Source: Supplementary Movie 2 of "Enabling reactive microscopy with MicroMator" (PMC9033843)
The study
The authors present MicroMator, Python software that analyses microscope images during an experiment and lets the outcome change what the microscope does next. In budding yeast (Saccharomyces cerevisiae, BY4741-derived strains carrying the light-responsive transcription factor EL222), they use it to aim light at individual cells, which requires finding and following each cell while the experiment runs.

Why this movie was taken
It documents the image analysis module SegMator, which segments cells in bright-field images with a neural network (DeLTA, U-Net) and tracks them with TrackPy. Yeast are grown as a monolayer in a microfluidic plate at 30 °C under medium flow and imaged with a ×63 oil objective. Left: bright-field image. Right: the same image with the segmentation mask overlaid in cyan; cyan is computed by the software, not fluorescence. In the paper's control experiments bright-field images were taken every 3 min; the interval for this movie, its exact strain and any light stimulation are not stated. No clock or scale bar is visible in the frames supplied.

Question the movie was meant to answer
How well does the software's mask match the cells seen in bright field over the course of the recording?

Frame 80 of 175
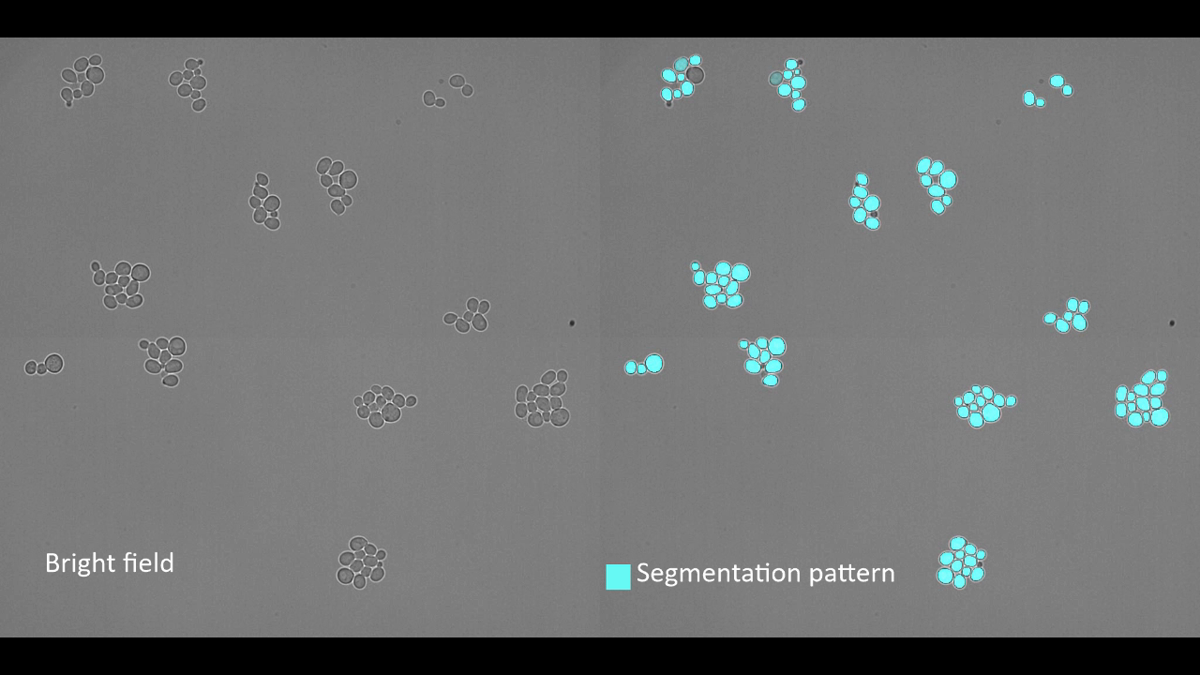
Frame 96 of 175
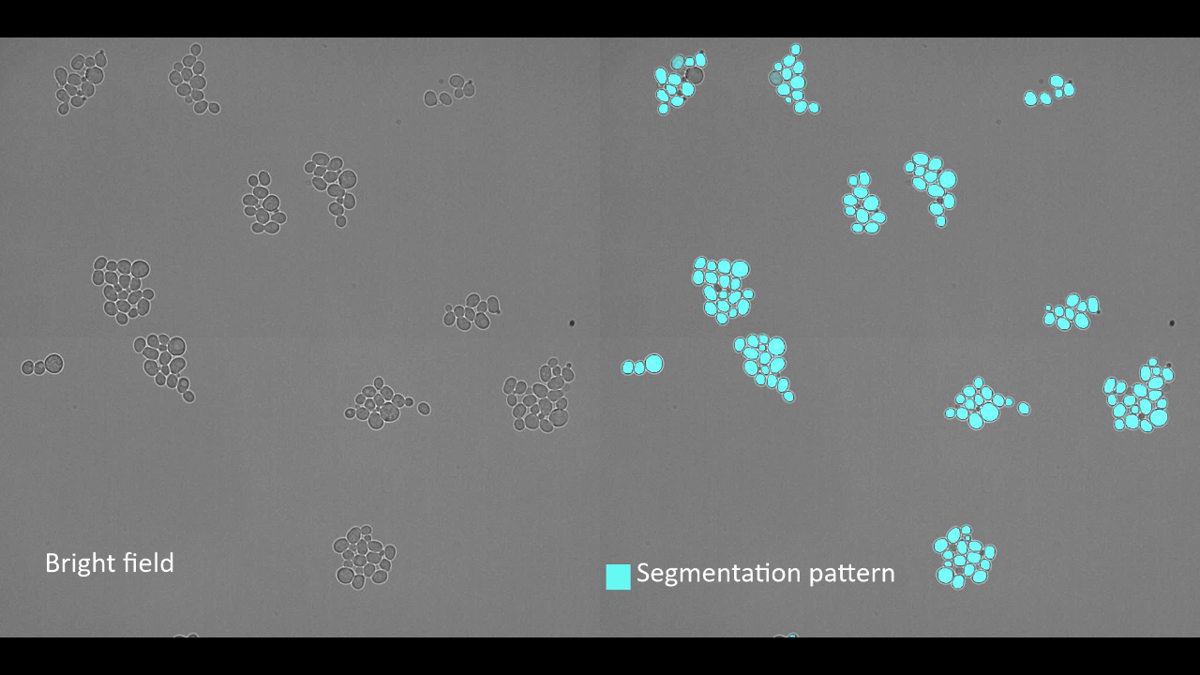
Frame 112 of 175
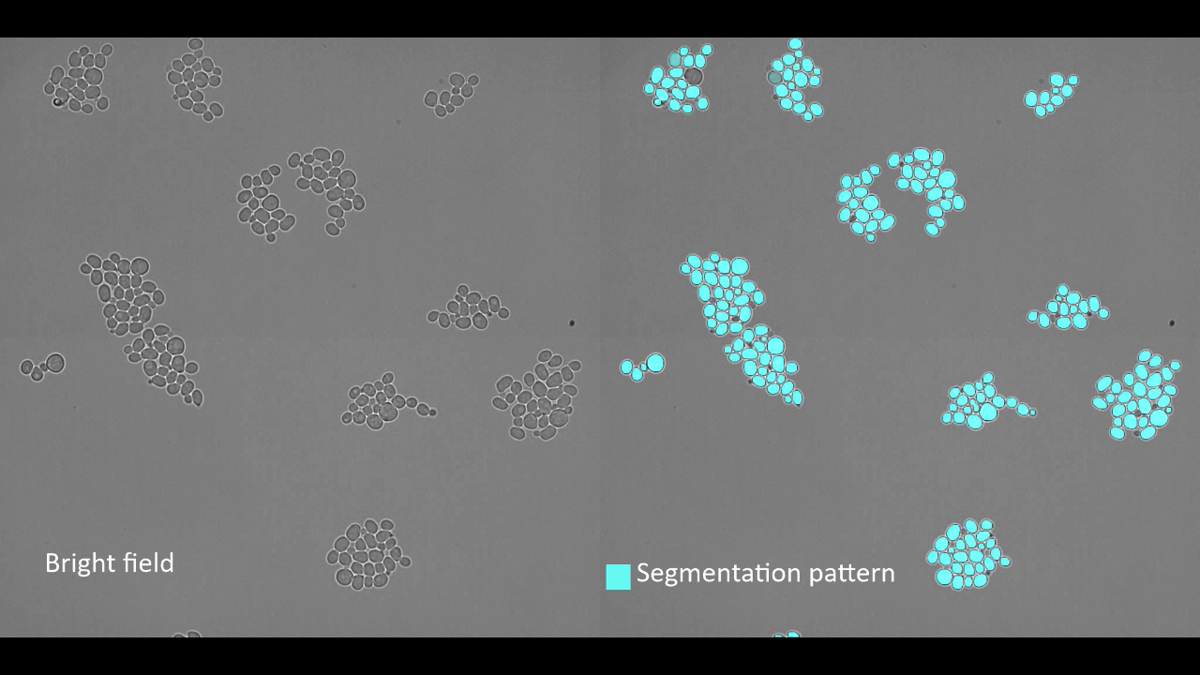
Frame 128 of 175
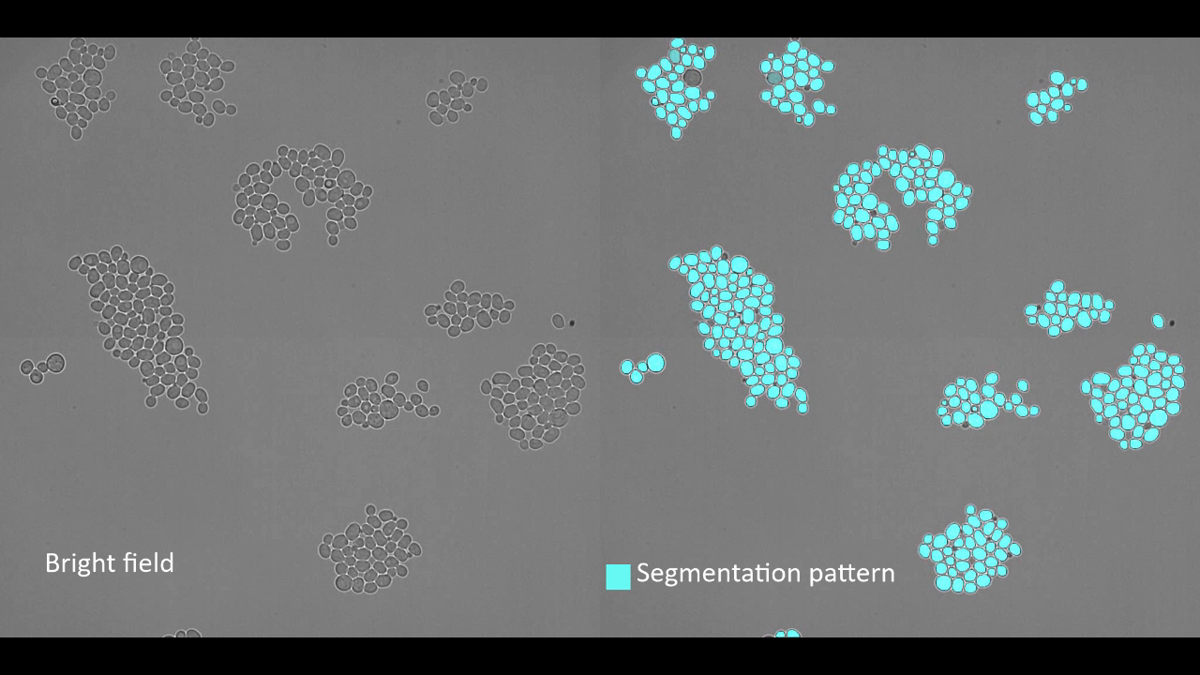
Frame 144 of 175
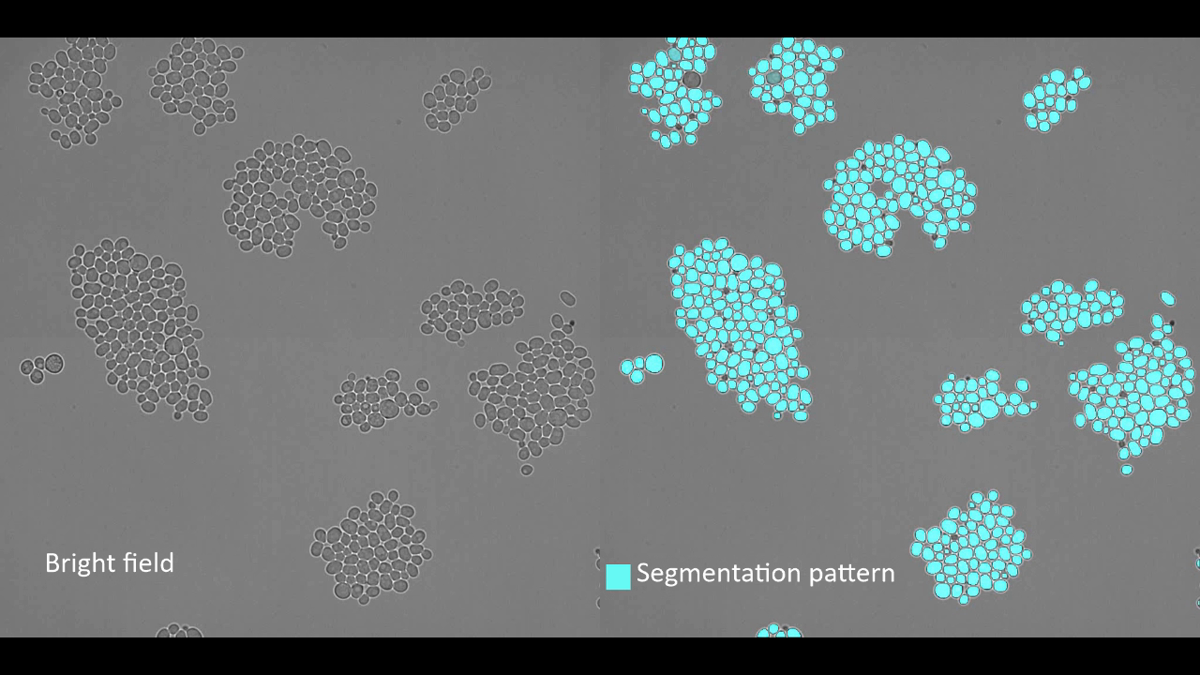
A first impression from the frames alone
A loose family falls far behind a compact family of similar starting area. Seen: the two families have similar masked area at 80, but by 157 the notes give about 4-fold growth from 48 against 14-fold. The lower-central family stays open and ragged, cells swing or detach at 85-86 and 124-125, and it remains small at 175 with space around it. The notes also record it as the brightest reporter family in the companion Movie 3. Inference: three causes remain possible. Daughters may be lost to flow, division may be slower, or light exposure and reporter expression may carry a cost. Slow growth could itself concentrate a stable reporter by reducing dilution, so brightness alone cannot give the direction of cause.

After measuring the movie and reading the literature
One yeast family grows at half speed throughout
Among twelve yeast families growing side by side, one doubles about every 166 minutes while ten double in 74-94, and its new buds swell about 37% more slowly than in seven normal families, so the family is truly slow and not just losing cells; such slow families are already known in yeast and the cause here is untested.

What is untested comes first: the movies cannot say why this family is slow, whether its state lasts, or how a reporter-free strain would behave under the light.

The observation holds. From frame 48 to 157 LOOSE grows 4.15-fold and BOTTOM 14.26-fold. LOOSE is the exception: 10 of 12 families grow at 0.022-0.028 per frame, LOOSE at 0.0125 and a far-left pair at 0.0053. At three minutes per frame that is a doubling of 166 min against 74-94.

Loss is not the main cause. Detached cells at 85-86 and 124-125 remain; one cell clearly vanishes at 133-134. A screen flags at most 10 events, 623 px, as many as in fast families, against a gap of 4,460 px. The decisive test follows each new bud once: 34 buds in LOOSE swell at a median 3.34 px per frame, 495 in seven normal families at 5.33. This narrows my first estimate from half to about 63% of normal. It leaves part of the family's 47% deficit to rarer budding, which I did not measure, or to some loss.

Light or reporter alone is not the cause. Movie 3 is the same field with fluorescence. Unlit-strip families, lit left2 that stays nearly dark to about 100, and BOTTOM, brightest early, all grow normally. Unlit families are slightly fastest, so a small light cost remains possible. LOOSE is already slow at 48-76 (0.0156 v 0.0224-0.0263).

Direction of brightness is only suggested. In the falling phase LOOSE loses reporter concentration most slowly, and decline tracks growth over nine families (r=0.73, p=0.025), but the rank test gives p=0.10 and two slow families drive the fit. Total red still rises in most, and brightness does not predict growth. The reporter has no degradation tag. Slow dilution is likely a part of it.

The paper does not report slow families; its reviewers' exchange raises dilution for edge cells. The stated 0.004 per min growth does not match most families here, a side point. Levy et al. is the nearest paper opened: heritable, mostly log-linear growth differences among isogenic microcolonies; van Dijk et al. describe slow subpopulations. What remains new is one example. Movie 4 holds one slow family, resembling the pair and not LOOSE. Raw fluorescence, mitochondrial staining and regrowth of the lineage would settle cause.

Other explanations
1) Loss of daughters as main cause (about 3%): at most 10 flagged events, 623 px, many only movement, against a 4,460 px gap to BOTTOM at 157; loss cannot slow bud swelling. But bud deficit (37%) is smaller than the family deficit (47%), so rarer budding or some loss must supply the rest; birth intervals were not measured. 2) Light as sole cause (3%): all families except LOOSE and the pair grow at 0.022-0.028, in lit area or unlit top strip; top-strip families lie at the high end (0.0258-0.0283 v 0.0221-0.0238), so a light cost of order 10% is not excluded. 3) Reporter as sole cause (4%): BOTTOM, brightest early, and left2, nearly dark until about 100, both grow normally; lineage-specific sensitivity not excluded. 4) Local medium or space (5%): free space around LOOSE, neighbour 'right' at 0.0233. 5) Mask error: bright field agrees. 6) Causes of the slow state, not separated: mtDNA loss, old founder (large cells also found in normal families), mutation/aneuploidy, epigenetic stress state.

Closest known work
PMC3348152 (Levy 2012), passages opened: nearest. Isogenic yeast microcolonies show wide, generally log-linear growth-rate distributions, heritable over several generations, with petites not a major part. Left as new: only the example, seen in a flow monolayer with bud swelling and reporter decline measured in one family. PMC4557116 (van Dijk 2015), passages opened: slow isogenic subpopulation with stress and DNA damage signature. Search hits only, not opened: PMC7876269, PMC6241136, PMC8938947.

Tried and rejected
Wash-out as main cause. Light or reporter as sole cause. Brightness predicting growth: no correlation. Large founder: not specific. Small-object swelling mixed buds with small mature cells and reused tracks; replaced by unique new buds, which narrowed half to about 63% of normal. Texture-mask growth in Movies 3-5: several seeds failed or merged; only LOOSE 0.0130 and BOTTOM 0.0212 in Movie 3 match the main masks. Not done: sub-lineage growth, birth intervals. Frame 68 red values are the blue overlay, ignored.

